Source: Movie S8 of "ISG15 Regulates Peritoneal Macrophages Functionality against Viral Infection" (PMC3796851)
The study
The authors compare cells from normal mice and from mice lacking ISG15, an interferon-induced ubiquitin-like protein, and test what ISG15 does in macrophage responses to virus and in phagocytosis. They also test the part played by PI3K/AKT signalling.

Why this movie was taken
It belongs to a set in which drugs acting on the PI3K pathway are tested in wild-type cells. The cells are resident peritoneal macrophages from ISG15+/+ mice, exposed to type I interferon (100 units/ml, 16 h), then given wortmannin (100 nM, 1 h), a PI3K pathway inhibitor, before beads were added. Green: 1-µm fluorescent latex beads (described as GFP-conjugated), about 20 per cell. Grey: transmitted-light image of the cells (phase contrast in the paper). One panel, live confocal microscopy. The printed clock runs from 0 to 1 h 55 min over 24 frames, so about 5 min apart (the general methods say 10 min). Scale bar 50 µm.

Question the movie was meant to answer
How do macrophages treated with wortmannin interact with the beads over about two hours, and where are the beads relative to the cells?

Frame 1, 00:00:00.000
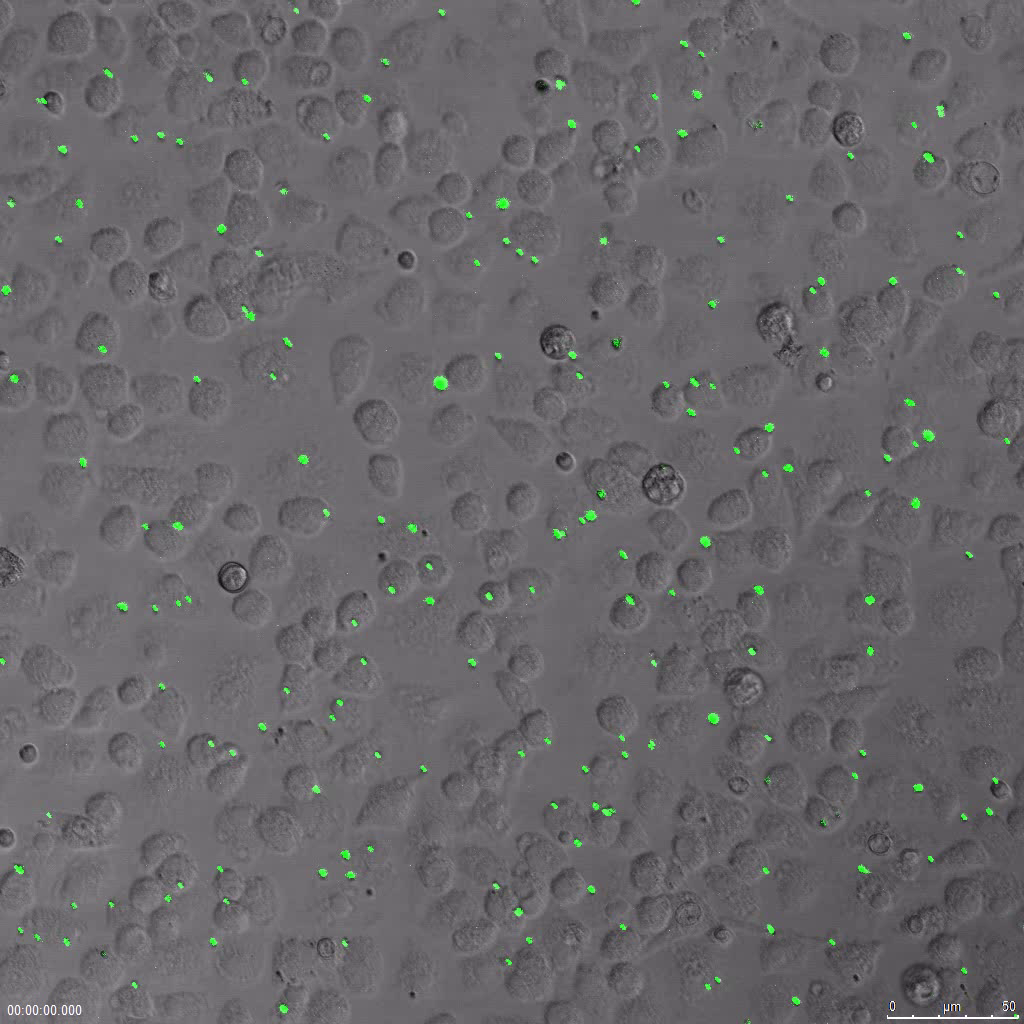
These are resident peritoneal macrophages, phagocytes that line body-cavity surfaces and clear particles. Bare latex normally sticks to scavenger-type receptors; actin then pushes membrane around the bead, and the sealed phagosome moves inward. Class I PI3K makes PIP3 at the forming cup, supporting membrane extension, closure and AKT signalling, while the class III enzyme Vps34 makes the PI3P needed for phagosome maturation. Wortmannin covalently blocks both classes. In other macrophages, PI3K inhibition typically leaves binding intact but stalls engulfment, and small particles are often less affected than large ones, so with 1-µm beads the outcome is open. Here the cells were also primed with interferon, and the movie asks whether they still capture and internalise beads.

At the start the macrophages form a crowded layer, some rounded and others flattened and faintly outlined, so they are attached. A few coarse-textured round cells may be dying or another peritoneal cell type. Contact has already begun: many beads, single or in small clumps, sit at cell margins, some overlie cell bodies, and others lie in the gaps. Most cells carry none or only one or two, well below the nominal 20. A bead over a cell could be on it or inside it; this single view cannot separate them.

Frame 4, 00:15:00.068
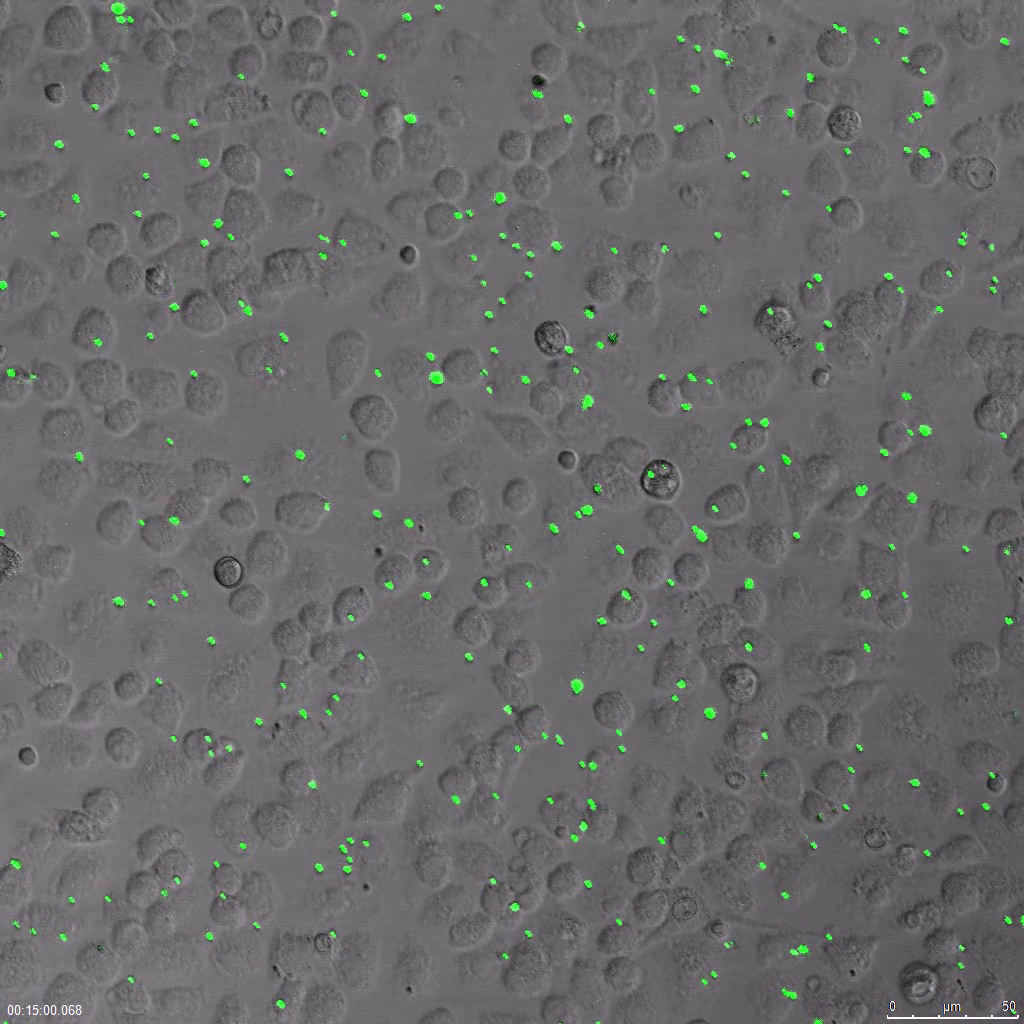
The macrophage layer is mainly receiving more beads, with little sign that the cells are gathering them. Bead signals rise from about 180 to 260 by 15 minutes, over cells and in the gaps, where one large clump landed and then stayed. This fits beads still settling from the medium: 1-µm latex sinks only a micrometre or two per minute, and clumps sink faster.

Most beads present at the start keep their position against their cell once the slight shared drift is discounted, with a typical step of about 0.2 µm in five minutes. In the drug-free, interferon-primed movie of the same series, beads shift about 2 µm per step as their macrophages crawl and change shape. Such stillness suggests that wortmannin has quieted the actin-driven cell surface, though cooler or less healthy cells would look similar. Beads in the gaps are equally fixed, so staying put does not prove receptor binding.

Almost all macrophages keep their outlines and reach for no beads. The exception is one broad, granular cell whose edge is drawing in and darkening. One coarse-textured round cell gained bead signal over its body, perhaps just a bead resting on top.

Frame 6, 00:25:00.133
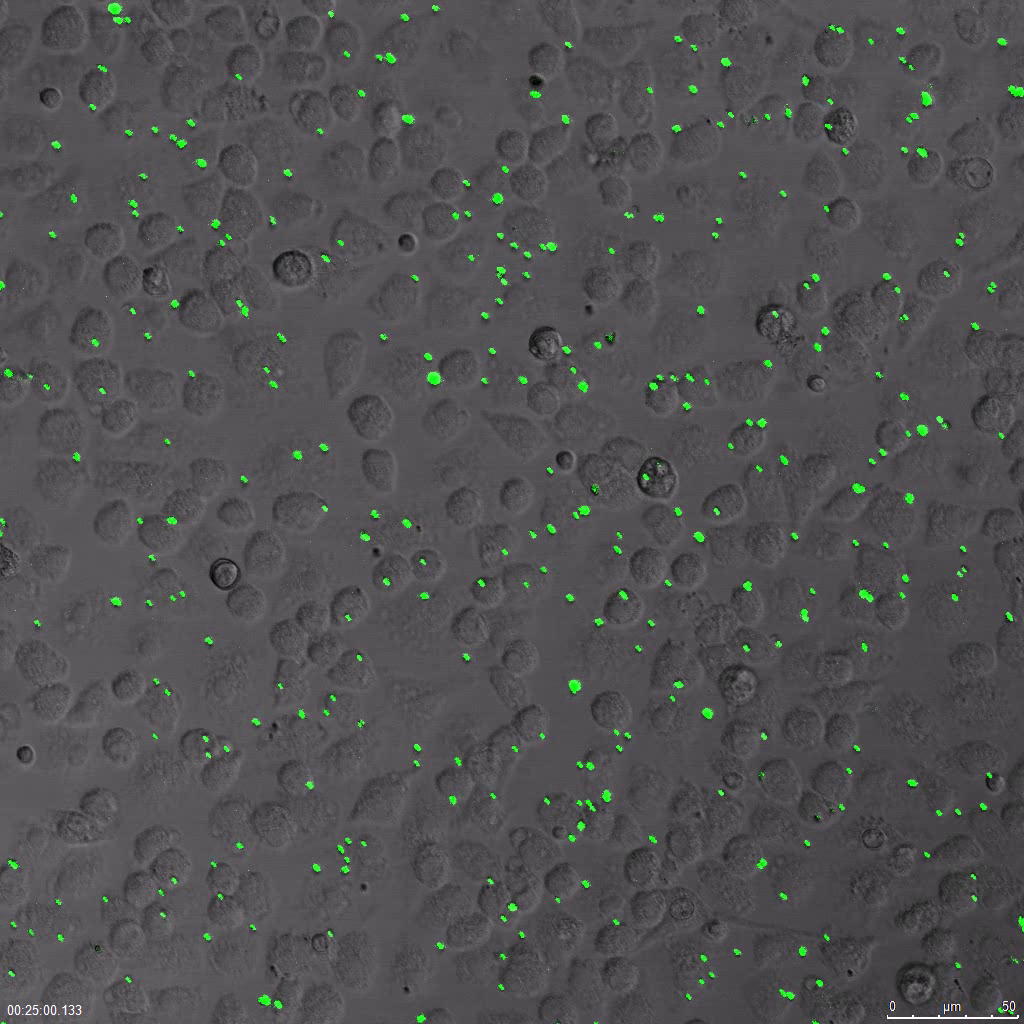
The macrophages are still collecting beads mainly by passive arrival. The count keeps rising over cells and in the gaps, while most beads already seated at cell margins hold their place. One rounded macrophage near the middle gains beads along the edge where others already sat, probably as fresh landings, since I see no membrane reaching for them. A few clumps shift or disappear, so some contacts are still loose. No attached bead clearly travels from a margin toward a cell centre, which fits slowed engulfment under wortmannin but does not prove it.

One cell changes on its own. A broad, irregular macrophage contracts by 20 minutes and is a compact, coarse-textured sphere by 25, so it has retracted its spread edges. Early death or detachment is most likely; interferon, PI3K blockade and imaging stress could each contribute. It carries no obvious bead load, so bead uptake is an unlikely trigger. This strengthens the earlier suggestion that some coarse round cells are failing macrophages.

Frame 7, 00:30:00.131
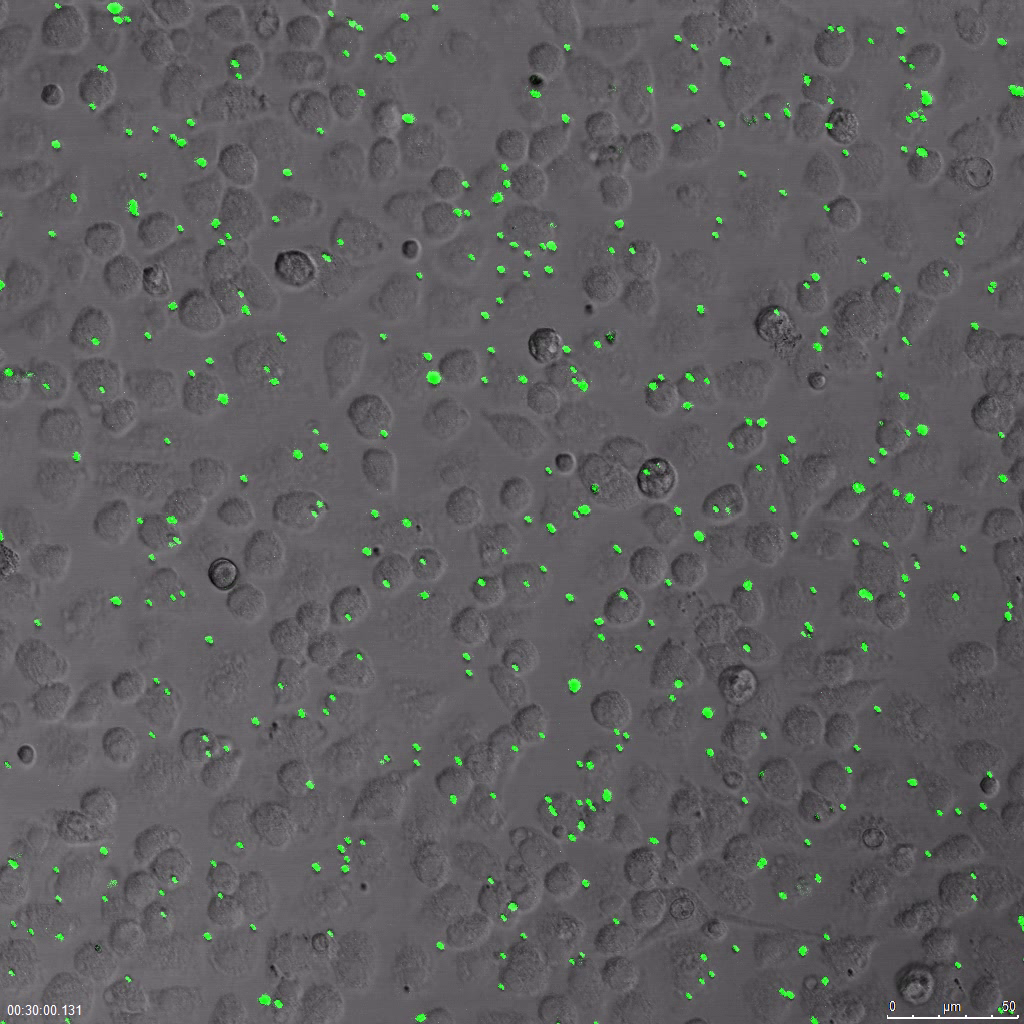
The macrophages keep accumulating beads by contact, and some of those contacts prove reversible. New beads appear at the margins of several previously bare or lightly loaded cells, while one oval macrophage gains a second bead signal over its body, which could be on top or inside. Most older beads keep their positions against their cells. However, the rounded macrophage near the middle loses one bead from the row along its upper edge, and a clump in a nearby gap is displaced or gone.

Such losses suggest that some beads are held weakly, as expected if they have landed without being enclosed; a bead drifting out of the focal plane could look the same. Again, no attached bead is clearly carried inward. Under wortmannin, low PIP3 may be leaving cups unfinished, but without an untreated comparison here, slow uptake and blocked uptake look alike. The coarse round cells stay round and none visibly respreads, which favours lasting damage over a brief contraction.

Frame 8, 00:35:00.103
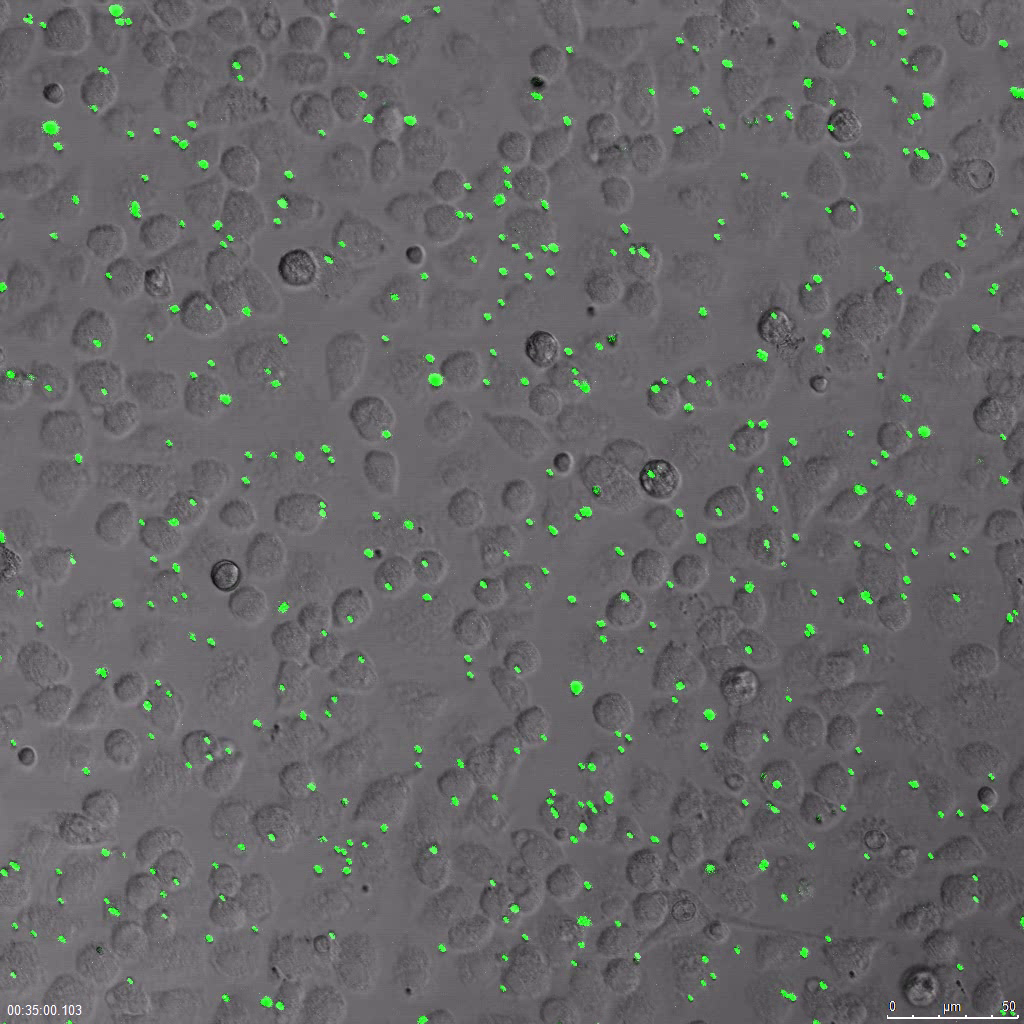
Beads are still reaching the macrophages faster than they leave, and the cells are not visibly drawing them in. Single beads now appear over the bodies of a rounded macrophage and a flattened one that were bare five minutes ago, and a large clump has landed among the spread cells. Appearing directly over a cell body, rather than moving in from its edge, fits fresh settling on the upper surface.

A minority of contacts still fail: about 20 beads go while about 60 arrive, and a small group at one cell's lower edge is among those lost. The oval macrophage keeps both of its beads, which have swung together near its margin and now read as one stacked signal. That is rolling or loose tethering at the surface, or a shared cup, rather than loss or inward transport. Most other marginal beads keep their places, so wortmannin still spares attachment; stalled cup closure remains a guess.

The macrophage that contracted stays a dark, coarse sphere. Its outline goes from slightly angular to round, a small change in a cell that has already retracted.

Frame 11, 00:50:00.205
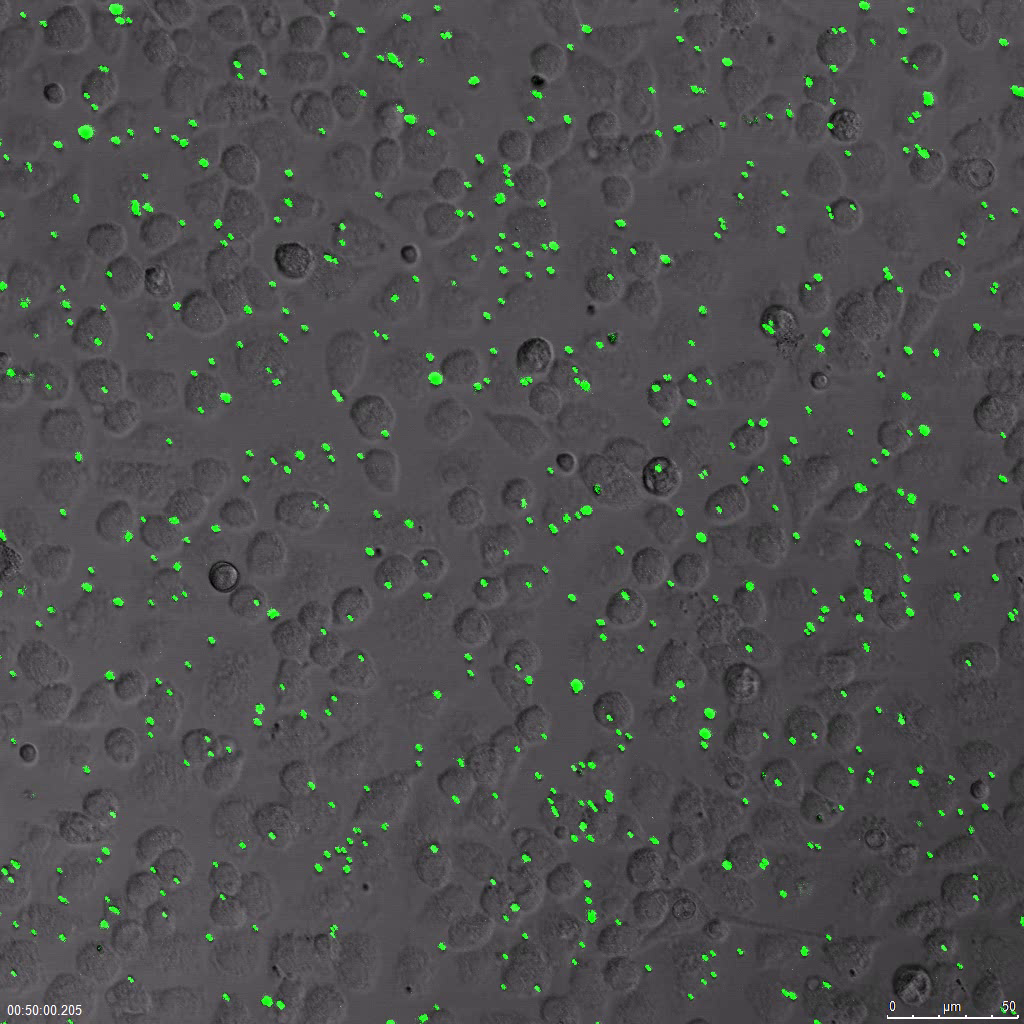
The macrophages are still capturing beads, and individual contacts are now diverging: some persist, some fail, and one may be starting to move inward. Several rounded cells that were bare at 35 minutes have one or two beads over their bodies by 50, and more sit in the gaps, so supply still seems to drive loading. One macrophage loses the bead on its upper part between 40 and 45 minutes, and another loses the signals over its centre, suggesting that those beads were unsealed on the surface, although focus could contribute.

The exception is an oval macrophage with two beads stacked at its margin. The pair reorients, and one bead ends a few micrometres farther over the cell. This could be early uptake, surface transport or simple rolling, so it is only a hint that wortmannin leaves some bead handling intact.

Some coarse round cells shift slightly while spread neighbours stay put, consistent with weakened adhesion.

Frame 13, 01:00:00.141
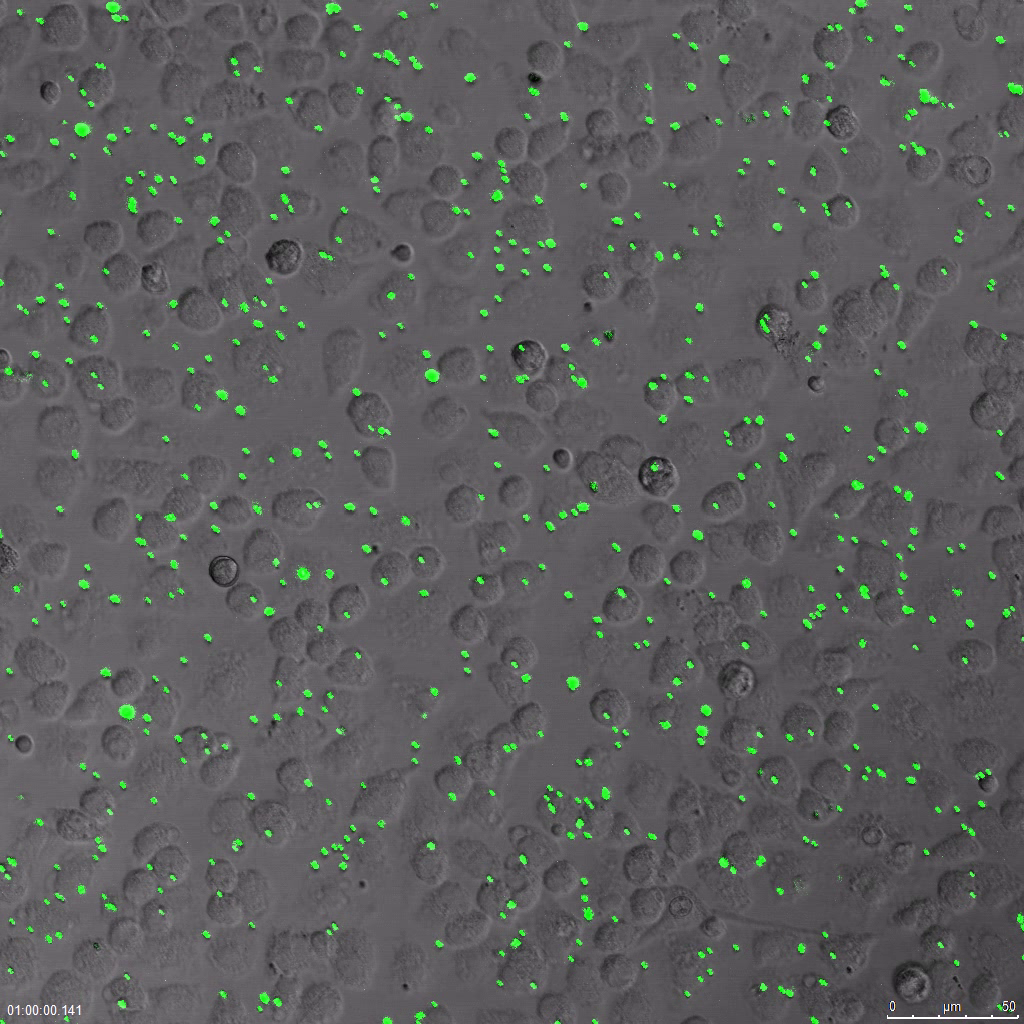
The macrophages are still gaining beads mainly by deposition, and after an hour most remain lightly loaded. Two large clumps land by 55 minutes and then stay, one in a gap and one beside a small group of cells. A rounded macrophage with a single bead on its lower edge has one at its upper edge by 55 minutes and more along the lower edge by 60. Its outline hardly changes, so I see no sign of cells reaching for beads.

Binding stays uneven: another rounded cell loses its only bead by 55 minutes, and its neighbour's new bead changes place along the edge by 60, as expected for unsealed surface contacts. An oval macrophage keeps two beads near its margin, which jostle by a micrometre or two without travelling to the centre. This fits wortmannin sparing attachment more than engulfment, though beads may enter without moving sideways.

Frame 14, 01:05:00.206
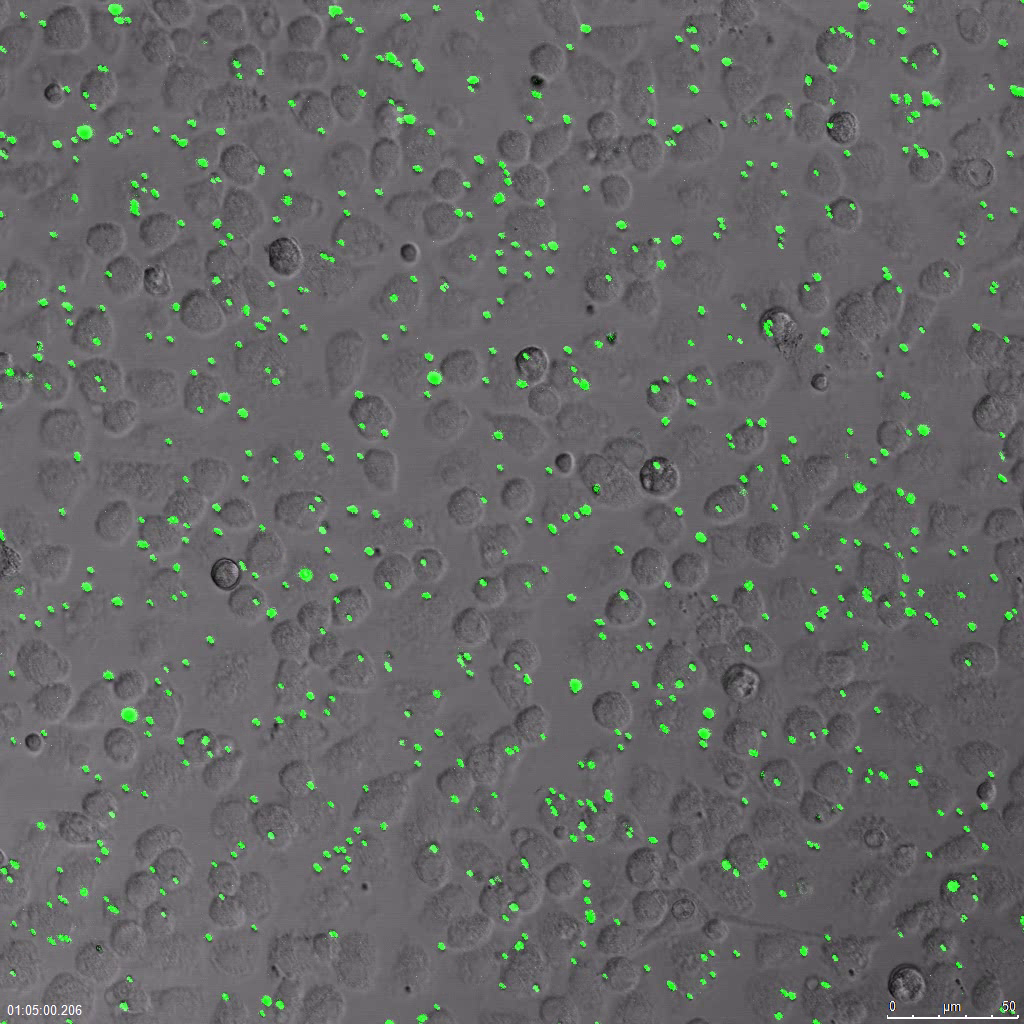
The macrophages keep binding new beads, and nearly all beads already on them hold still; only a few shift, and those show no steady inward course. One rounded macrophage had a small group of beads along its lower edge. By 65 minutes the group has split, with one bead a few micrometres along and slightly over the cell and another at the margin. The oval macrophage's pair swings from side by side to stacked but stays near the edge. Reorientation without net inward travel suggests loosely held surface beads or incomplete cups, as low PIP3 could produce, though membrane ruffling or shallow phagosomes could do the same.

New single beads reach other margins, and a large clump lands over a cell that had only two peripheral beads, so deposition continues. Several small dark round bodies, about 7 µm across and possibly lymphocytes, move more than the shared drift, and one loses most of its beads. They are less firmly attached than the macrophages, whose outlines barely change.

